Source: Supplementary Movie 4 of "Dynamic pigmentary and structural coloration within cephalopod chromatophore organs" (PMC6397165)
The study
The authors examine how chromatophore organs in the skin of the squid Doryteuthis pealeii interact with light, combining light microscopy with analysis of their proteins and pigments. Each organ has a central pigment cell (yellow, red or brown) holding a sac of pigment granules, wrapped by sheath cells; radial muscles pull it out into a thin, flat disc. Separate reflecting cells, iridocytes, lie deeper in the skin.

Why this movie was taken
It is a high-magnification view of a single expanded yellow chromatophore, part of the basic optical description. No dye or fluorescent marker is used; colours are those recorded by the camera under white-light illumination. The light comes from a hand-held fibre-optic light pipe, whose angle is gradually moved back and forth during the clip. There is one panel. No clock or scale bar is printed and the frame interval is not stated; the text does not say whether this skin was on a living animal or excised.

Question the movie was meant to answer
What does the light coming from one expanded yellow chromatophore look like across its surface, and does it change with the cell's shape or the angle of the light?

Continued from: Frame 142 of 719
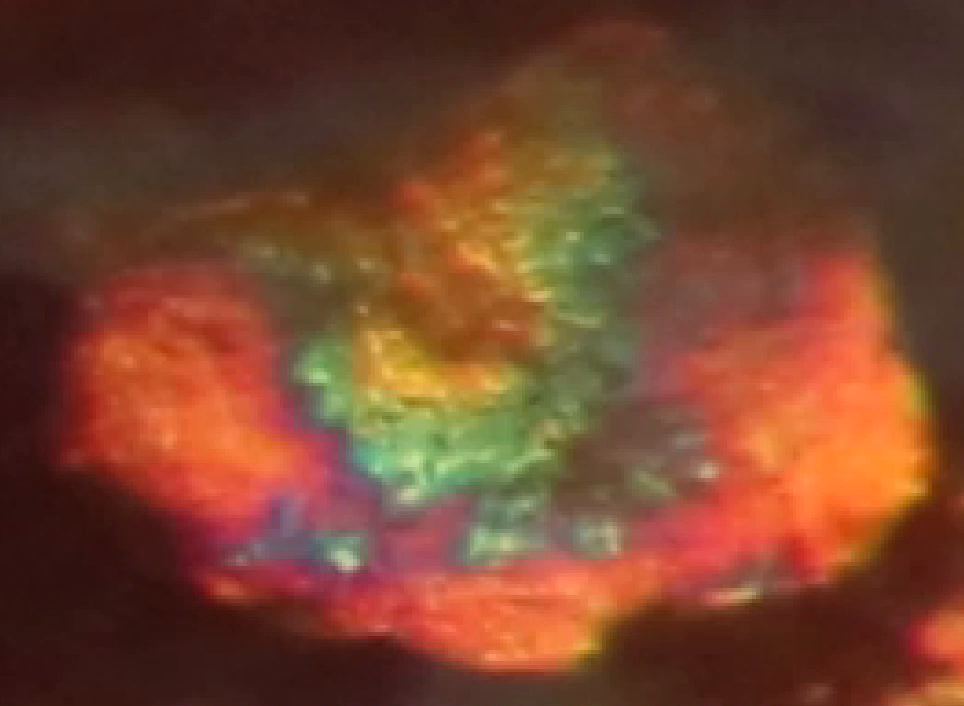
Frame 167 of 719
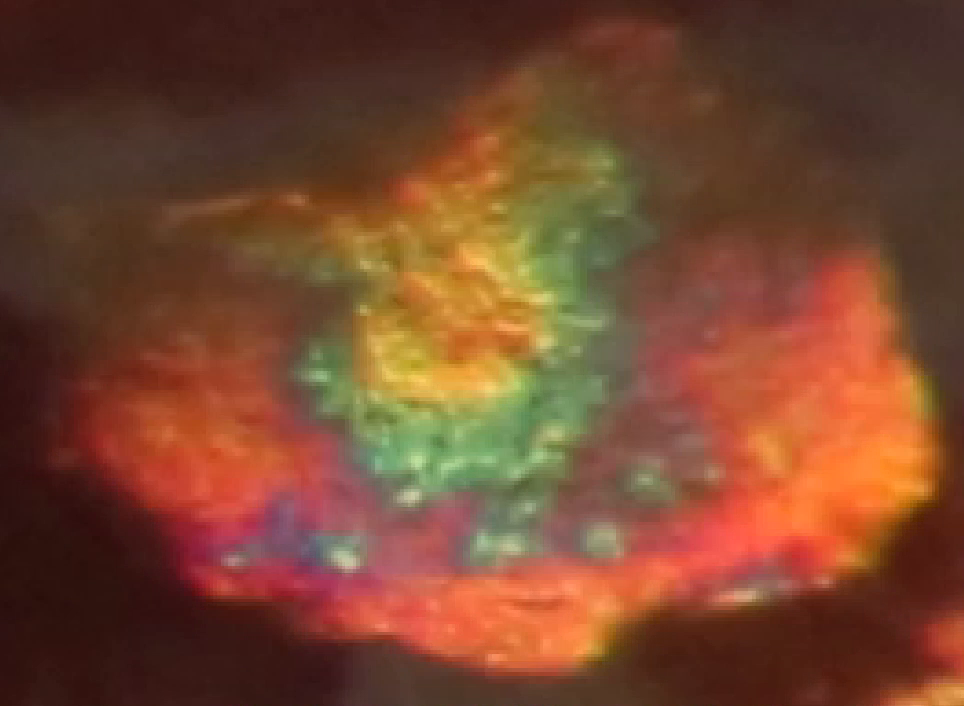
The expanded chromatophore shifts its reflection from one flank toward its centre. After about frame 146, the flank lobe dims in steps, its upper part first, while the dull centre brightens to yellow-orange. The light pipe has probably tilted again, losing reflection from one slope and gaining it from another.

The sac itself also moves a little: it widens slightly further until about frame 160, to some 5% more area than in the opening frames, then begins to draw in. That change is too small to gather pigment into the centre, so the centre's brightening qualifies my treatment of it as mainly pigment colour. Reflecting surfaces probably lie over or within it too, although light scattered back through pigment could look similar.

The crescent stays yellow and the glints stay green to blue-green as the lobe retreats. Hue therefore does not follow the lobe's brightness; it stays with the enlarged organ. This supports stretch, rather than light angle, as the main cause of the colour shift at frame 136. The opposite flank barely changes, arguing against overall dimming, but sheath cells and iridocytes remain unseparated.

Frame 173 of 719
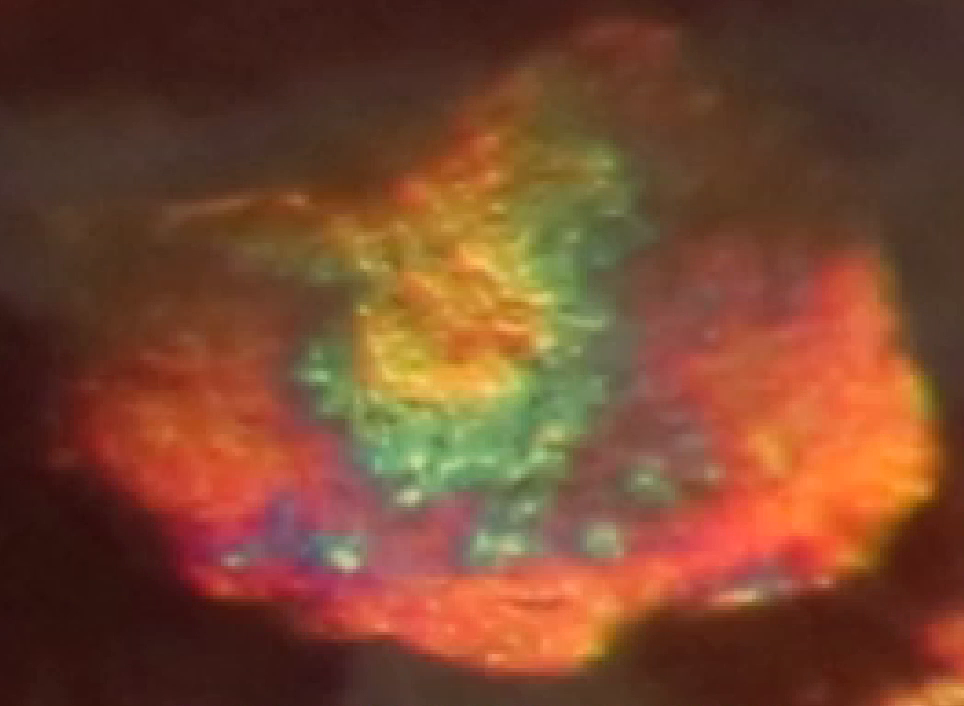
The chromatophore shows nothing new here, because frames 167 to 173 hold one recorded picture. The steady corners, glints and centre are repetition, so they do not show that the light pipe has paused or that the muscles are holding the sac.

In this view, a similar colour order runs from the centre toward both flanks: long wavelengths, then blue-green, then a dim violet zone, then long wavelengths again at the margin. If surface tilt alone set hue, opposite slopes under one oblique light should probably differ more. This qualifies my frame 142 mention of curvature: reflector spacing, layer thickness or pigment thickness may change from centre to rim. A pattern centred on this organ mildly favours its own sheath or pigment cell over deeper iridocytes, but pigment overlying iridocytes could filter their light in a similar pattern.

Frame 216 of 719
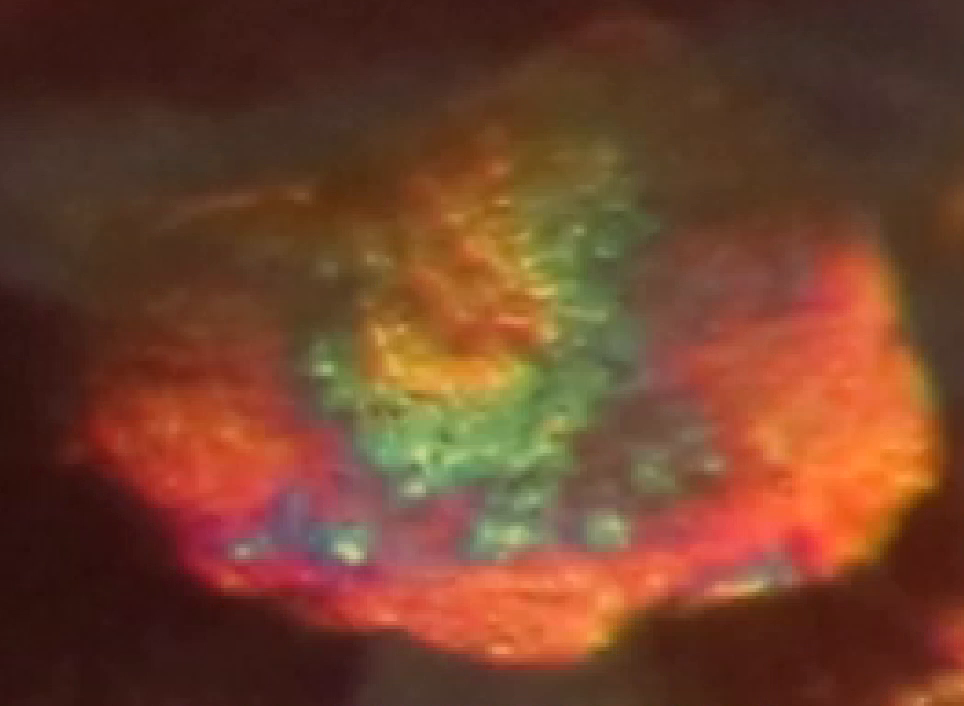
The expanded chromatophore draws in slightly and its inner colours move back toward longer wavelengths. By about frame 213 it has lost some 2.5% of its area since frame 173, and the crescent has turned from yellow toward orange and the adjoining glints from blue-green toward green. By frame 216 it has begun to widen again and the glints are turning back. Slight relaxation and renewed pull by the radial muscles, or strain of the skin, could do this; the movie cannot tell which.

Brightness follows a different course. The outward band reappears by frame 180, before the opposite flank lobe brightens and spreads around frames 195 to 202; both then fade. The light pipe has probably swept across differently tilted surfaces. The band's return in the same place favours a fixed strip of tissue, but does not show which organ owns it. Hue drifts in one direction up to about frame 213 while the lobe brightens and fades, so it again follows size rather than the lobe.

By frame 216 the centre, upper lobe and apex are all dimmer. The crescent stays fairly bright, which fits a change in light direction or the edge of the beam.

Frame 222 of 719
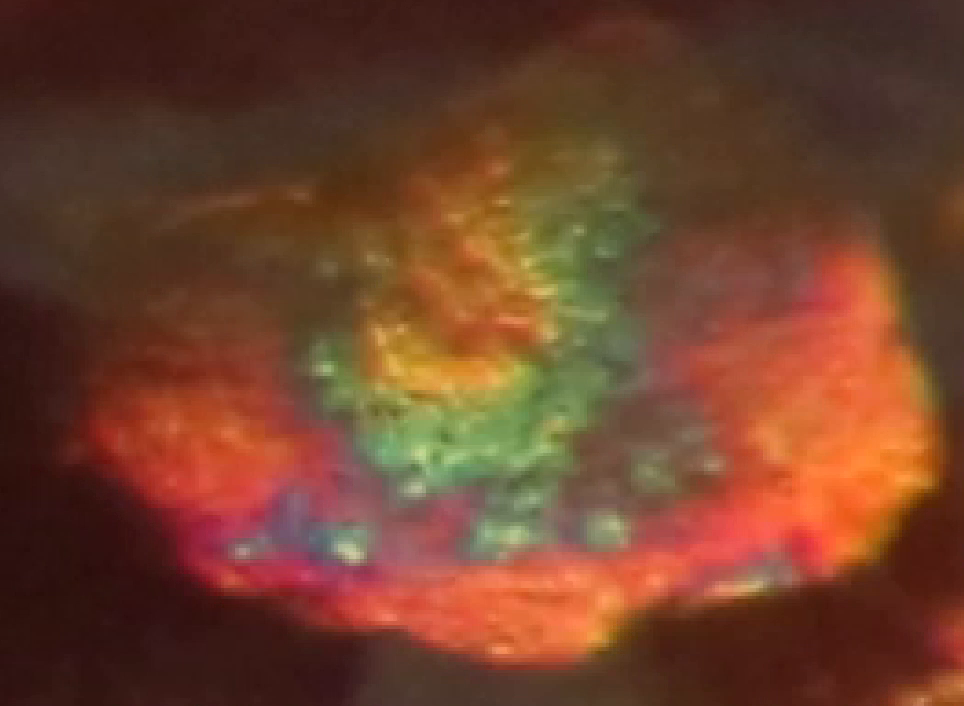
The chromatophore shows no visible change in its folds, glint clusters or rim corners. This interval contains at most one fresh picture, so the dim upper organ and bright crescent cannot be called lasting, and neither a paused light pipe nor steady muscle tension has been shown. A change in reflecting direction still cannot be told from the edge of the beam falling across the organ.

The view does expose a limit on reading hue at its rim. Edges facing one flank carry a thin yellow-green fringe, while some facing the other turn magenta, so colour misregistration in the optics may contribute to these outermost hues. The rim colours, including part of the violet in the sequence I described at frames 142 and 173, are therefore weaker evidence for reflector spacing than the broad blue-green zone around the centre, which is too wide to be such a fringe.

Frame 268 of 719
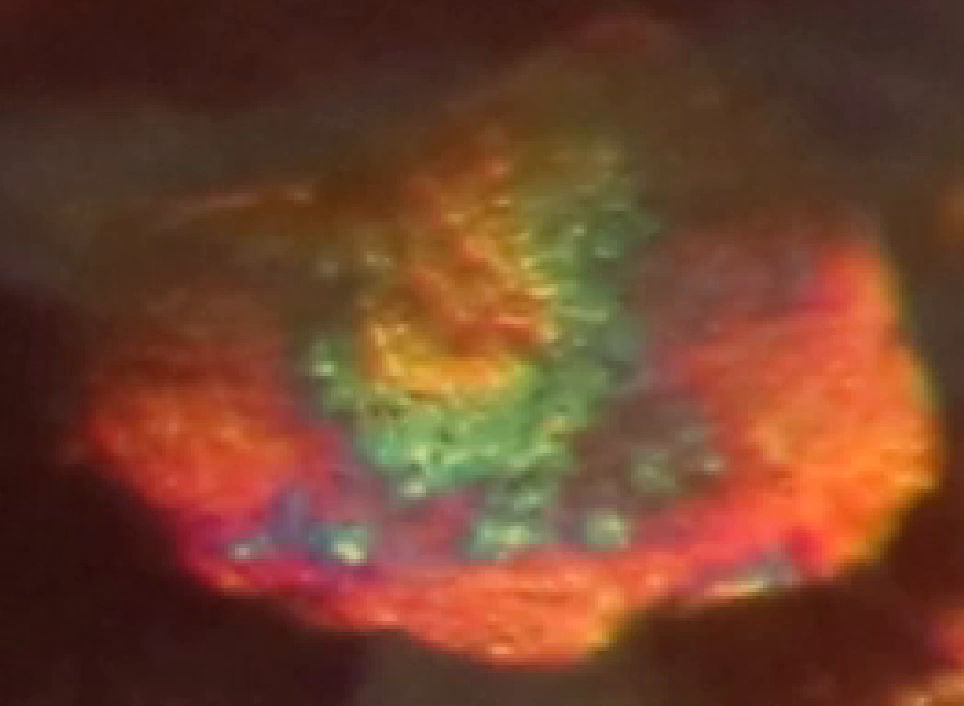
The chromatophore widens again, and its inner colours shift toward shorter wavelengths with it. Up to about frame 243 the glints and rim corners move apart until the organ reaches its largest size so far, 1 to 2% more in area than at the start of this interval, while the adjoining glints turn from green toward blue-green. The upper part of one flank lobe and some glints dim a little, but nothing flares and the outward band does not light up. Hue therefore changes with size while the reflected brightness drifts only slightly, the clearest separation yet of stretch from light angle. Thinning of stretched layers would give a shift in this direction; slight radial pull and skin strain remain equally possible causes of the stretch. The whole organ also jitters, which is skin or camera motion.

The return that follows is not recovery: from about frame 244 the clip runs the same pictures backward. It therefore does not show that the sac drew in again or that its reflectors are unchanged. Sheath cells and iridocytes remain unseparated.

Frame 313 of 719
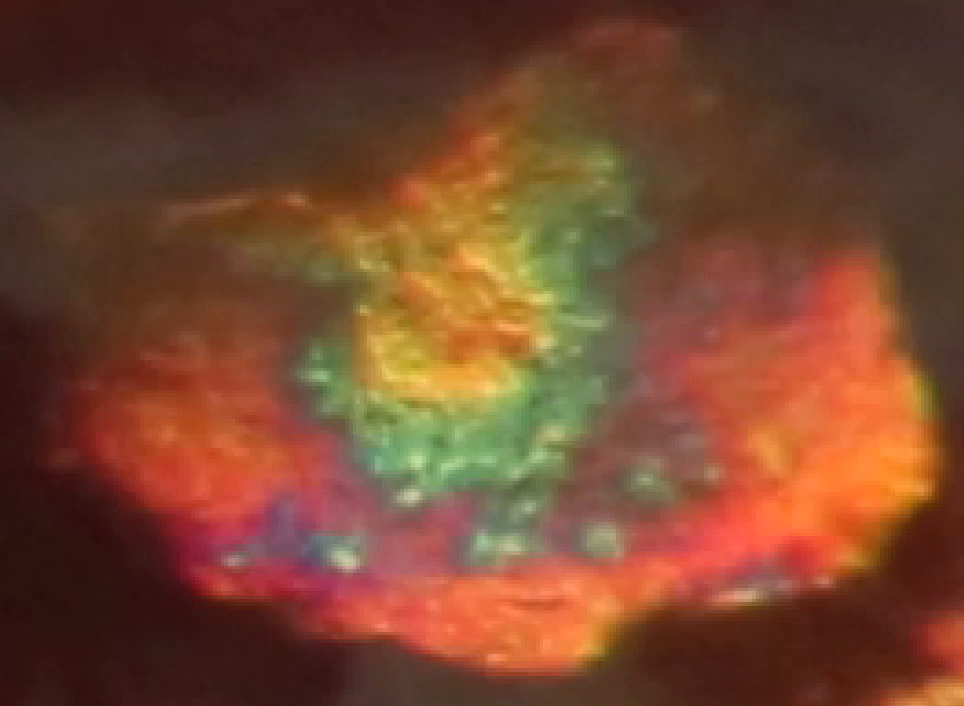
The chromatophore's changes here are the pictures of frames 173 to 216 run backward, so they are a second look and not a second cycle. In this direction the organ first narrows slightly, then widens by about 2.5% in area by frame 313, and the crescent and central folds turn from orange toward yellow and the glints from green toward blue-green as it widens. The link between size and hue therefore reads the same either way, but its repetition is no independent support, and the clip does not show which direction time really ran.

The brightness changes also recur in reverse: the band is faint by frame 275 and clear by 283, the opposite flank lobe spreads and then retreats, and the centre brightens last. One comparison between pictures is still useful: the band beside the upper corner is lit while the apex is dim, and unlit when the apex is brighter. Reflection away from the camera therefore seems likelier than a simple beam edge as the reason for the dim upper organ, though a patchy beam remains possible. Sheath cells and iridocytes remain unseparated.

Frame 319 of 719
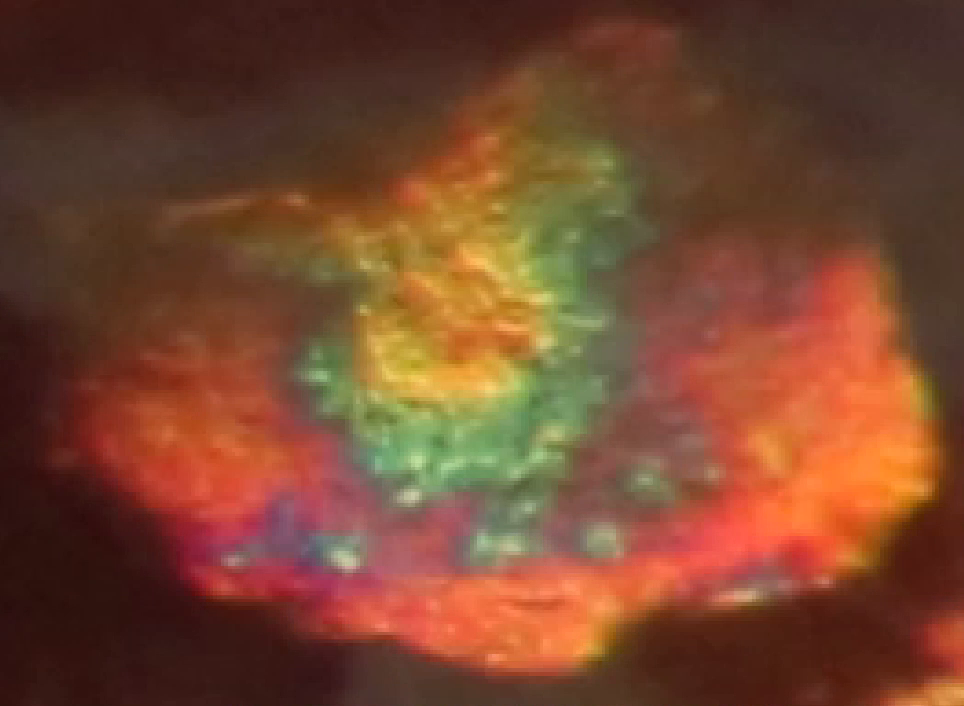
The chromatophore shows nothing new here, because frames 313 to 319 hold one recorded picture, already seen at frames 167 to 173. The steady centre, folds and glints are repetition, so they show neither a paused light pipe nor a held sac.

The view does offer a spatial clue. Bright, varied reflection stops close to the organ's rim, while the adjoining skin stays dark. If a continuous sheet of iridocytes below supplied the glints, some should probably show through the skin beyond the rim, where this organ's pigment does not cover them. Their absence mildly favours reflectors in the chromatophore's own sheath or pigment cell. Iridocytes could still lie only beneath the organ, or face another direction in the surrounding skin.

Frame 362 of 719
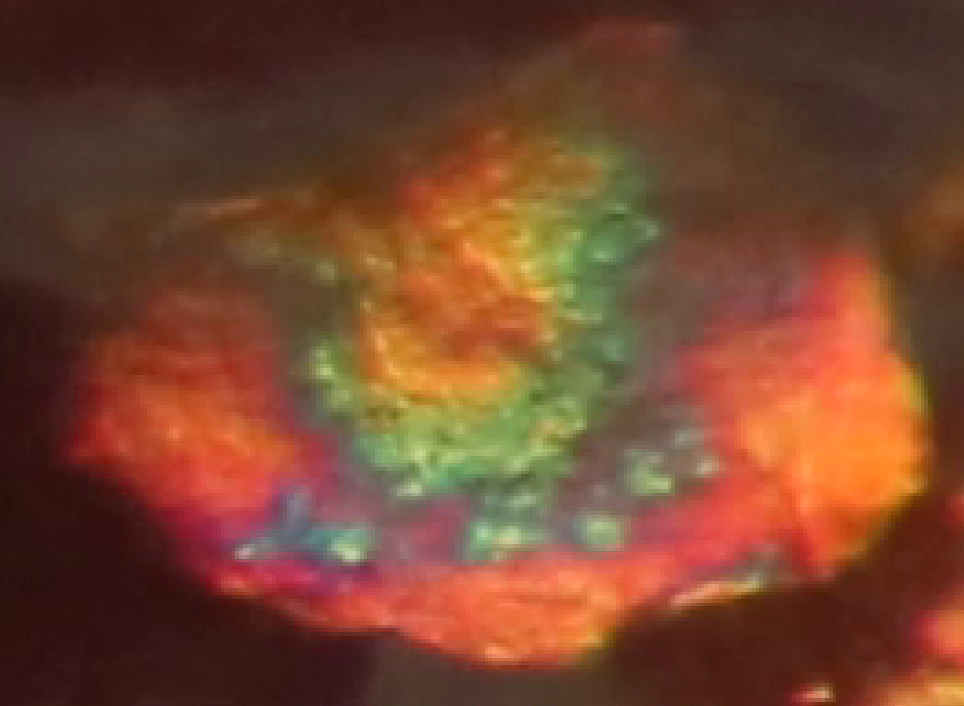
The chromatophore draws in slightly and its inner colours move toward longer wavelengths. From about frame 345 its glints and rim corners close up, reducing its area by about 4% by frame 362. From about frame 341 the central folds and crescent turn from yellow to orange and the surrounding glints from blue-green to greener, while the branched cluster below the flank lobe goes from violet toward blue. Thicker layers in a less stretched organ would give such a redward shift, and the glints change hue while staying bright, which dimming explains poorly. The centre's own hue could also owe something to pigment or lost surface reflection.

These are, however, the pictures of roughly frames 125 to 171 run backward, the same step in which I saw widening and a blueward shift by frame 136. The interval is therefore not a separate demonstration of reversibility. The opposite flank brightens, arguing against overall dimming.

The flank lobe spreads upward to a peak near frames 341 to 348, then retreats, yet the centre's hue does not return. Brightness and hue again part company, as expected if the lobe follows the light and the hue follows the stretch. Sheath cells and iridocytes remain unseparated.

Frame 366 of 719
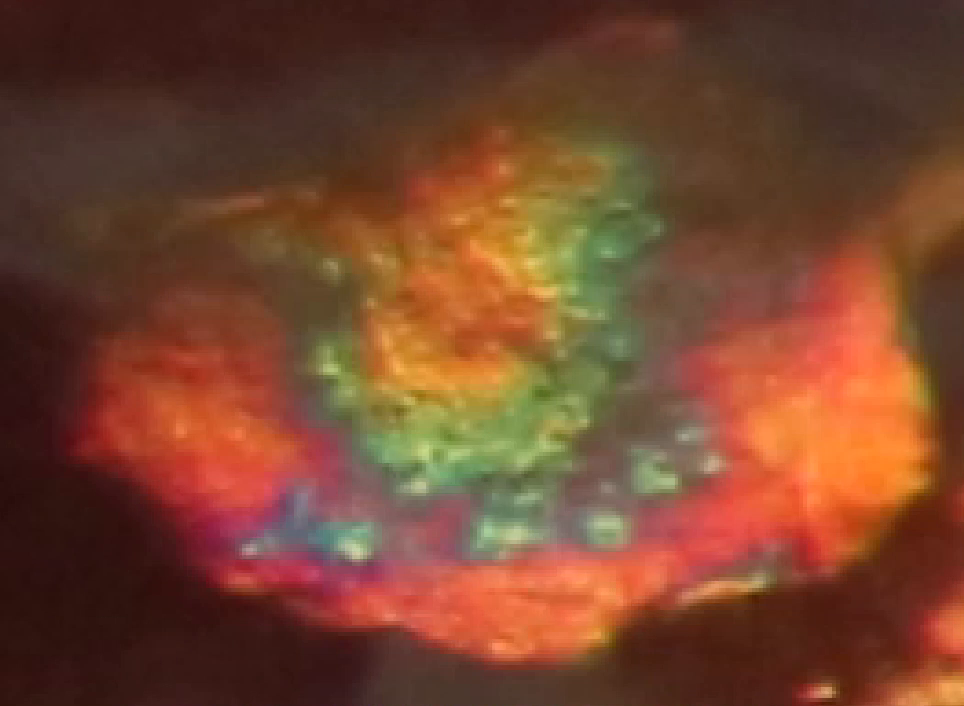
The chromatophore holds its expanded shape: rim corners, central folds and glint clusters keep their spacing through a slight shift of the whole organ, so neither radial muscle pull nor elastic recoil is evident. The interval contains only one change of picture, and it is one already shown in the other direction around frame 124, so the orange centre and green glints are not shown to be lasting.

Outside the upper corner of the brighter flank, the dim patch lengthens into the outward band. This is the band's earlier fading seen backward, so it is not another reappearance, and its suddenness comes from each picture being held for several frames. The pair is still informative: the corner is undisturbed and the opposite flank lobe hardly differs while the band does, so the band and lobe probably reflect in different directions. A narrow darker gap seems to separate the band from the redder corner, mildly favouring neighbouring tissue over this organ's stretched margin, but colour fringing at that edge makes the gap uncertain.

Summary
A squid chromatophore is a neuromuscular colour organ: radial muscles stretch an elastic, pigment-filled cell into a disc, and recoil closes it. This one stays expanded throughout, but not perfectly still. The 719 frames contain only about 35 different pictures, each held for about six frames and played forward and backward, turning near frames 35, 243, 451 and 659. Everything distinct lies between frames 35 and 243; later returns are replays, and the true direction of time is not shown.

Two things change. The first is brightness, which moves between regions: one flank lobe peaks near frames 33–37, 80–93, 136–147 and 195–202, and an outward band beside the opposite flank lights on a partly different schedule, as expected of surfaces tilted differently under a moving light pipe. The second is size. The organ widens by about 5% in area between frames 93 and 155, narrows until 213, and widens again to about 240. As it widens, the central crescent turns from orange to yellow and the adjoining glints from yellow-green to blue-green; as it narrows, they move back. Interference reflection combined with pigment absorption probably explains these hues.

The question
The light from the expanded organ is strongly patterned: a yellow-to-orange granular centre, a green to blue-green zone of bead-like glints, a dim violet zone and an orange-red margin (frames 1, 142, 216). Some outermost rim colour may be optical fringing.

Hue around the centre changes with the cell's shape. Across the distinct pictures, crescent and main glint hue follow the organ's area closely (correlation about 0.97) and the flank lobe's brightness only loosely (about 0.4). Frames 216 to 243 show it best: the organ widens and the glints turn bluer while brightness only drifts down. Conversely, near frames 80 and 195 the lobe flares while size and central hue barely change. Glints just beside the lobe are an exception, turning greener when it brightens. Light angle therefore acts mainly on which regions are bright. The angle was not measured, the size change is small, and large expansion or full retraction is not shown. Distances within the organ grow more than the gap to neighbouring tissue, so magnification is an unlikely explanation.

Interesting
First, the hue shift is about what stretch predicts. If the layers keep their volume, 5% more area makes them about 5% thinner and moves an interference peak about 5% toward shorter wavelengths, enough to turn orange toward yellow. Moderately sure of the link, unsure of the cause. Spectra at fixed light angle during graded, stimulated expansion would test it.

Second, what moves the sac is unknown. In another squid, expanded chromatophores make small expansions and retractions driven by motor neurons, which are absent after denervation (PMC3069962). Something similar is possible here, but passive skin strain is too. Comparing innervated with denervated skin would separate them.

Third, bright reflection stops near the rim and its colour order is similar toward both flanks. In the same study's electrically stimulated skin under fixed light, glints appear as yellow chromatophores open and vanish as they close. Both favour reflectors in the organ's own sheath or pigment cell over separate iridocytes, though pigment overlying iridocytes is not excluded by this movie. Reflectin labelling, optical sectioning or imaging an isolated organ would test it.

